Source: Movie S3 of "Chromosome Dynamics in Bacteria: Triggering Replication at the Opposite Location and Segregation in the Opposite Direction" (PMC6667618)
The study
The authors put dnaA, the gene for the replication initiator, under a vanillate-inducible promoter. Removing vanillate lowers DnaA to a level too low to start replication, but the unreplicated centromere (parS) can still leave its usual place at the stalked pole. They then restore DnaA and follow the chromosome.

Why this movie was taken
It follows living cells of strain PM109 (parB::cfp-parB, dnaA::Ω, vanA::dnaA) after DnaA induction. Synchronized swarmer cells were depleted of DnaA for 3 h in M2G medium, given 250 µM vanillate (time zero) and placed on an agarose pad with vanillate. A single field shows phase contrast (dark cell bodies) overlaid with CFP-ParB (green), which binds parS and so marks the centromere. Before induction the focus may be at the stalked pole, mid-cell or the opposite (new) pole. About 6 distinct images; interval and scale are not stated for the movie, and no clock or scale bar is visible in the frames supplied.

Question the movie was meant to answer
After DnaA is restored, how do the number and position of centromere foci change over time, if at all, and does this depend on where the focus started?

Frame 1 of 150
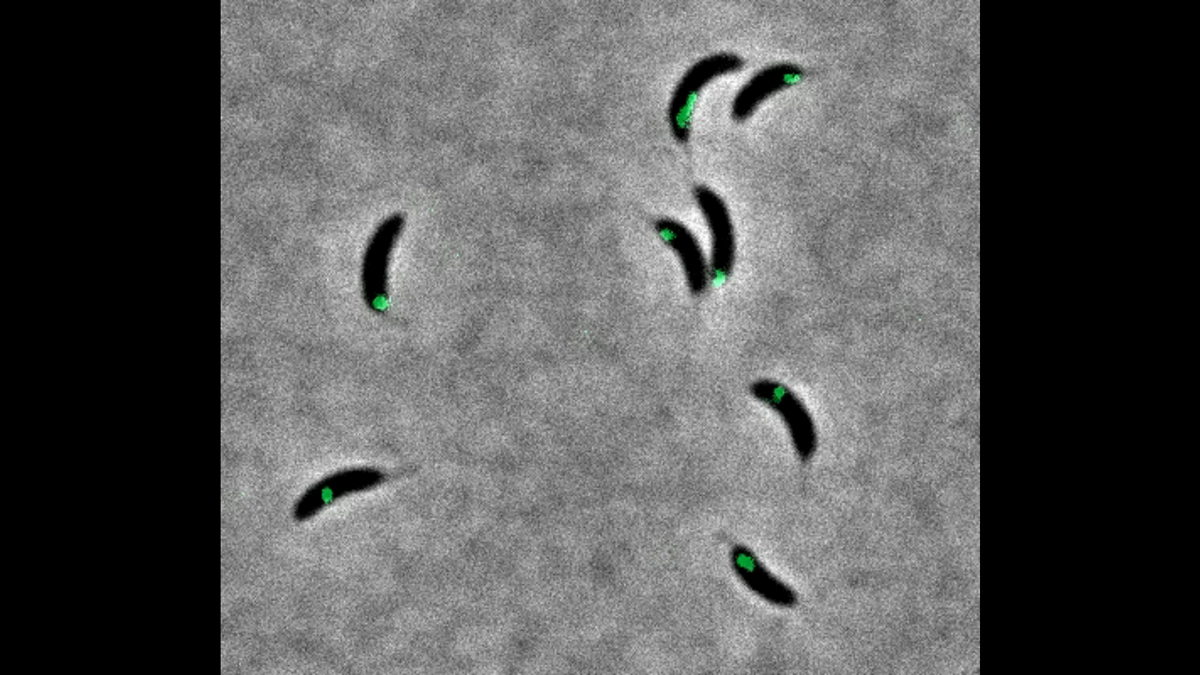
Each *Caulobacter* cell carries one chromosome whose centromere, parS, is bound by ParB, so each compact CFP-ParB focus marks a centromere or unresolved sisters. Normally, parS sits at the old, stalked pole, held by ParB binding to the PopZ polar matrix. DnaA opens the nearby origin, replication duplicates parS, and the ATPase ParA guides one copy to the new pole while the other stays behind. Here, DnaA depletion has separated centromere movement from replication, and vanillate now restores the initiator. The test is whether a centromere that left its usual place can still yield two correctly placed sisters.

The eight cells look undivided and probably not yet visibly segregated: seven have a single compact focus, and none has foci at both poles. Where a thin stalk can be made out, some centromeres lie near the stalked pole, whereas in at least one clearly stalked cell the focus lies in the opposite half, partway to the new pole. That fits parS moving without replication. In several cells the stalk is too faint to assign polarity. One cell holds an elongated ParB patch, which could be a centromere being stretched or moved, or sisters beginning to separate; one frame cannot tell.

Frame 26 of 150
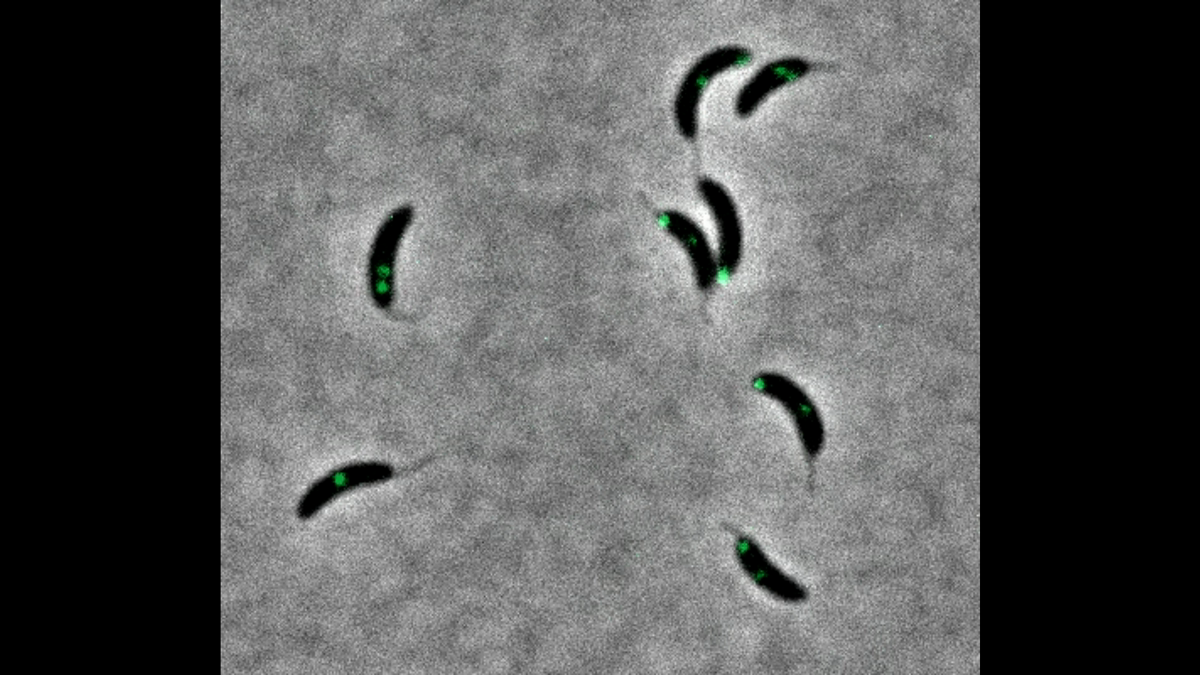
Restored DnaA has probably let most cells fire the origin and duplicate parS: six of the eight now carry two CFP-ParB foci. Cells whose centromere began near the stalked pole are caught at different stages. In two, the sisters still lie close together in the stalked half, and both sit inward of the pole. In two others, one copy sits at or near the stalk and a fainter one has reached about mid-cell, the usual one-way segregation.

A centromere that started away from the stalk also separates. In the cell whose focus lay in the half opposite its stalk, one copy is now at the new pole and the other has moved back to about mid-cell, so one centromere can send sisters in both directions. ParA probably drives this. The cell with the elongated patch in its stalked half now has foci near the new pole and at mid-cell but none at the stalked pole, so both copies have left the stalked end. The patch may have been a centromere in motion or sisters starting to part; two copies now do not decide between them.

Two cells still show one focus: one at a pole, the other shifted stalkward from the new-pole half to mid-cell. They may have initiated later or hold unresolved sisters.

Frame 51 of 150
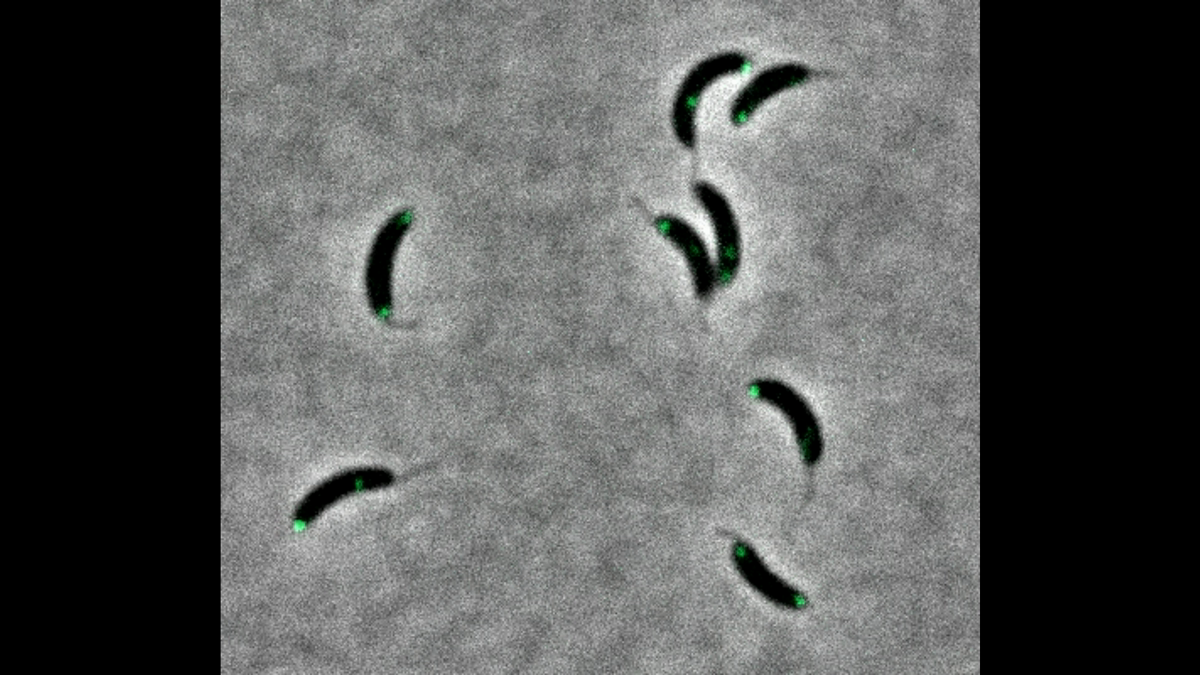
Segregation is now under way in all eight cells, each with two ParB signals, so the two single-focus cells at the last time point were probably just late to replicate or resolve parS. Three cells whose sisters began in the stalked half now have one copy at each pole, or close to it, the normal arrangement, though the stalk-side copy is faint in one.

Cells whose centromere had left the stalked pole are reaching the same layout in reverse. In one, the compact mid-cell copy has become a faint, drawn-out signal across the stalked third, more like a centromere in motion than a docked one. In another it has moved stalkward but not arrived. The formerly single, roughly central focus has become one copy at the new pole and one in the stalked half. The copies therefore seem to move toward whichever pole is empty, probably as ParB follows ParA.

Timing varies: one cell's second focus lingers faintly near mid-cell, and its neighbour's polar focus has only just split, with the sisters about a fifth of the cell length apart. No cell is clearly constricting.

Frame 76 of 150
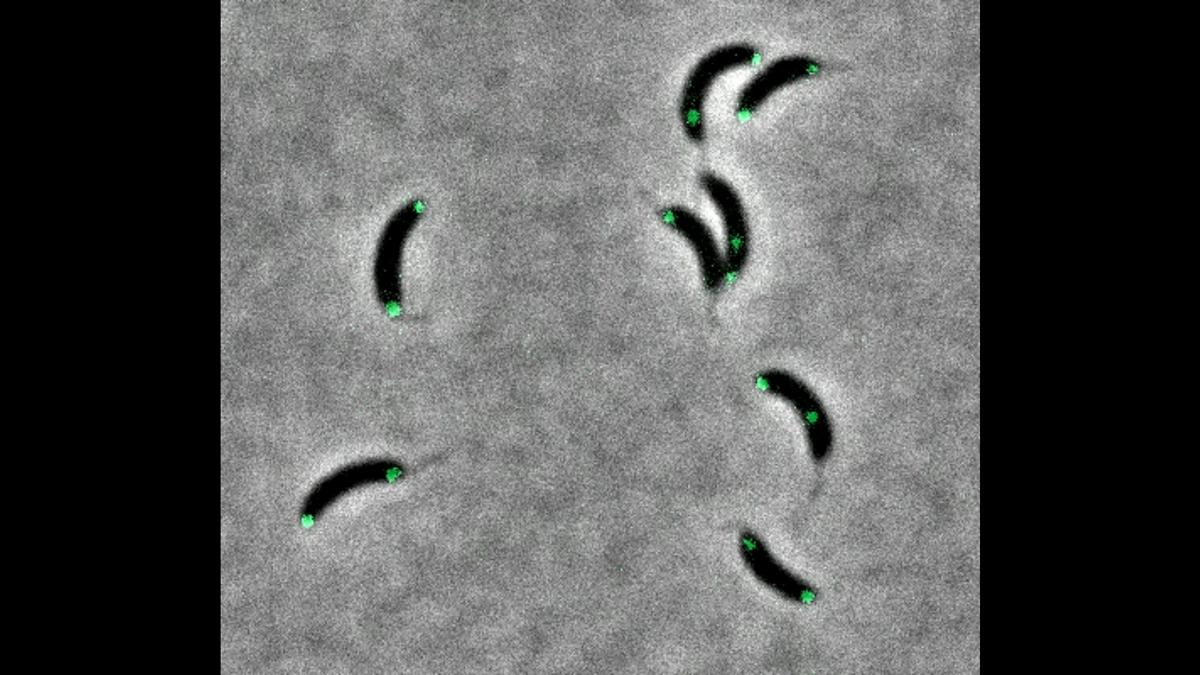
Centromere segregation is finishing in some cells but remains uneven. A cell that held one copy at the new pole and another short of the stalk now has both at or near the poles, so sisters can reach the normal layout by moving stalkward. A second such cell is close: its inner copy has shifted toward the stalked end but has not arrived. ParA probably powers this movement. The three cells that were already bipolar stay so, consistent with polar anchoring, probably by PopZ.

Travel toward the stalk is not always one-way. In the cell whose second copy was a drawn-out signal in the stalked third, that copy is again a compact focus, now not far from mid-cell and about where it was before the signal spread. It probably approached the stalked pole without being captured and moved back.

In the adjacent pair, one cell's sisters are still only about a third of the cell length apart. Its neighbour has lost the faint mid-cell signal, leaving one clear polar focus and weak, scattered signal near the other pole, too little to confirm arrival. No cell is clearly constricting.

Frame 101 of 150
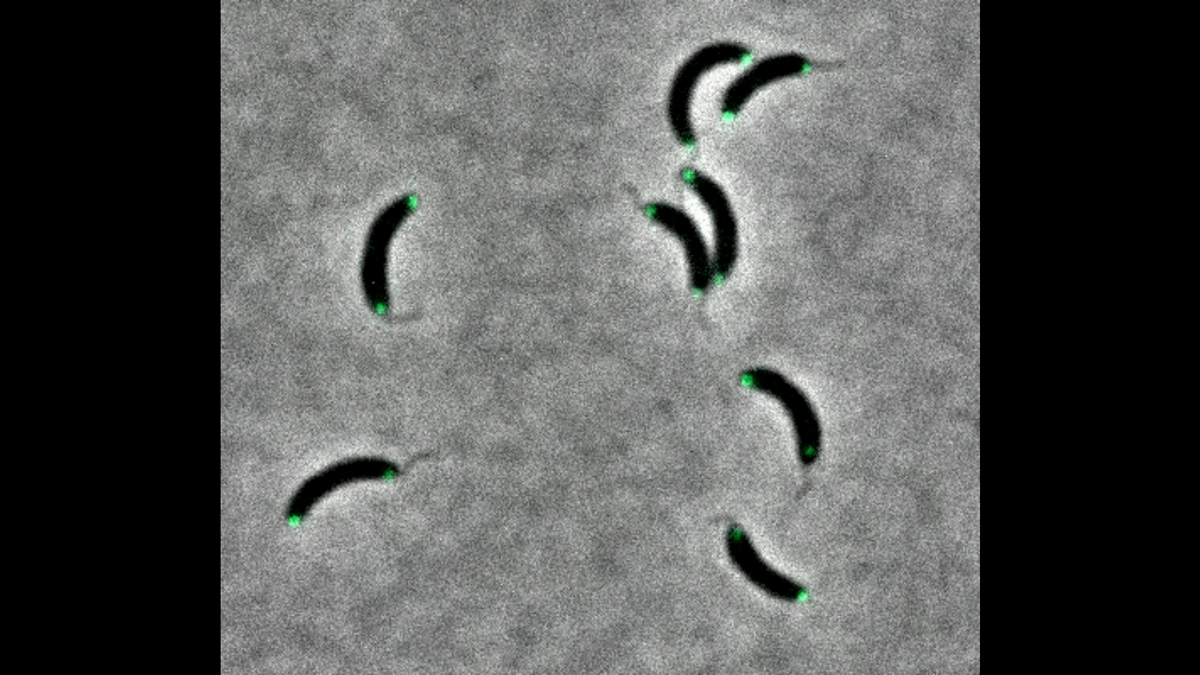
All eight cells have now completed centromere segregation, with one ParB-bound copy at or very near each pole, wherever the original focus lay. In the two cells whose inner copy had lagged, that copy has moved stalkward: one has reached the cell end and the other lies just short of the stalk. Sister centromeres can therefore reach the normal layout in either direction.

The sharpest change is in the adjacent pair. The cell whose sisters were only about a third of its length apart now has one at each end, so one copy crossed the remaining two thirds within a single image interval. This fits polar release and slow separation followed by rapid ParA-driven transport, as described in normal *Caulobacter* cells (PMC10120649). Its neighbour now has a small focus at the pole that had only scattered signal, so that signal was probably the second copy arriving or out of focus.

The four already bipolar cells hold their arrangement, consistent with PopZ anchoring. No cell has a third focus. The cells have grown by roughly a tenth, and at most a slight narrowing shows near the middle of a few, so centromere segregation has finished ahead of visible division.

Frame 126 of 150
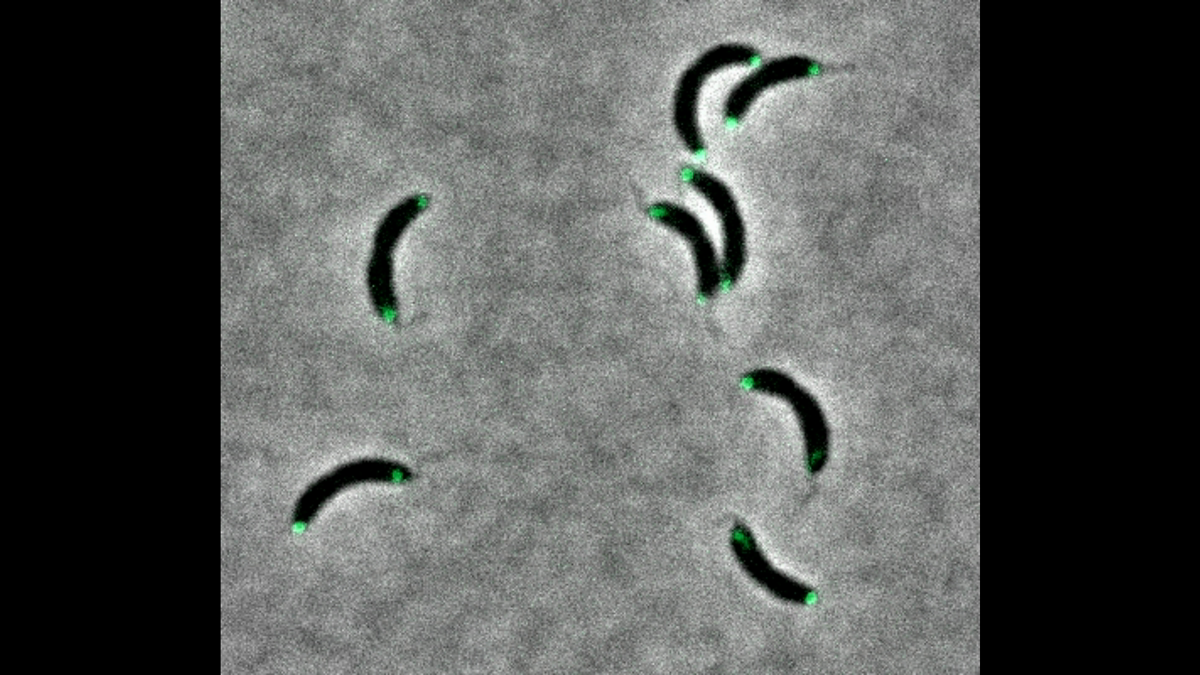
The cells are now entering division with their centromeres already in place. Most have developed a shallow waist near mid-cell, in several about a fifth narrower than the flanks, and each has lengthened by roughly a tenth since the previous image. None has divided. In *Caulobacter*, polar ParB organises bipolar gradients of MipZ, which blocks FtsZ ring assembly near the poles and confines it to mid-cell (PMC3355305), so bipolar centromeres would set up a central division site. That link is inferred here, since neither protein is labelled.

All eight cells keep a ParB-bound centromere at or near each pole. Sisters that travelled stalkward hold their places as well as those that travelled to the new pole, so the layout looks stable and is probably secured by PopZ. In one cell the stalk-side copy still sits slightly inside the tip, so close approach may not mean full docking.

In three cells the stalk-side ParB signal has become longer, and in one of these a faint second patch lies nearer the stalk. ParB may be spread over a loosened or moving centromere, or sisters from a new round of replication may be starting to part, since vanillate keeps DnaA expressed. Most new-pole foci stay compact, so whole-field defocus is unlikely, though a tilted cell could look similar. No clearly separate third focus is resolved.

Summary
In *Caulobacter*, DnaA opens the origin, replication duplicates the nearby centromere parS, and the ParB-bound sisters separate, normally by ParA-driven transport and PopZ anchoring. Here vanillate restores DnaA after depletion. At frame 1 no cell is bipolar: seven have one compact ParB focus and one an elongated patch. Some centromeres lie near the stalk; two lie in the opposite half. By frame 26 six of eight cells have two foci, and by frame 51 all do. Sisters near the stalk mostly send one copy to the new pole. In the two displaced cells, one copy reaches the new pole while the other travels stalkward, arriving near the pole by frame 76 in one and, after a retreat, by frame 101 in the other. In the patch cell both copies leave the stalked end, and the rear one returns to it by frame 101. At frame 101 all eight cells have a centromere at or near each pole, and they keep this layout at frame 126. By then the cells are about 30-40% longer than at frame 1 and most show a shallow mid-cell waist, but none has divided.

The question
After DnaA returns, one focus becomes two, and the two end at or near opposite poles. The starting place changes the route but not the final layout: stalk-side centromeres usually send a copy outward (frames 1, 26, 51), whereas displaced ones fill the new pole and send a copy back toward the stalk (frames 1, 26, 76, 101). The movie answers the number and final position clearly, but dependence on starting place only partly. Just two cells are clearly displaced, none with a visible stalk starts fully at the new pole, and some polarities are uncertain. This movie has no uninduced control or timestamps. The companion Movie S1, of another strain without replication, shows six cells whose origin signal moves away from its pole without resolving into two foci. That supports duplication needing DnaA, but it is not a matched control and rates cannot be compared.

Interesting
1. In two cells whose centromere began near the stalk, both sisters lie inward of that pole at frame 26, then one sits back there by frame 51 in one cell and by frame 76 in the other. Replication or early segregation may loosen the PopZ tether before re-docking. Moderately sure of the movement, unsure of the cause. Test: rapid imaging of ParB with labelled PopZ.

2. In one displaced cell the stalkward copy spreads across the stalked third at frame 51, is compact again not far from mid-cell at frame 76, and nears the stalk only at frame 101. At frame 126 it and two other stalk-side foci look drawn out while most new-pole foci stay compact. The old pole may capture a returning parS less readily, or the late spread may be a second replication round. Moderately sure of the retreat, low confidence in the cause. Test: z-stacks with labelled PopZ and a replisome marker, plus vanillate washout.

3. One adjacent cell holds its sisters about a fifth of the cell length apart at frame 51 and a third at frame 76, yet is bipolar at frame 101. Separation and release may limit timing more than transport does. Confident of the delay, less so of the cause. Test: faster imaging of replisome, ParB and ParA together.

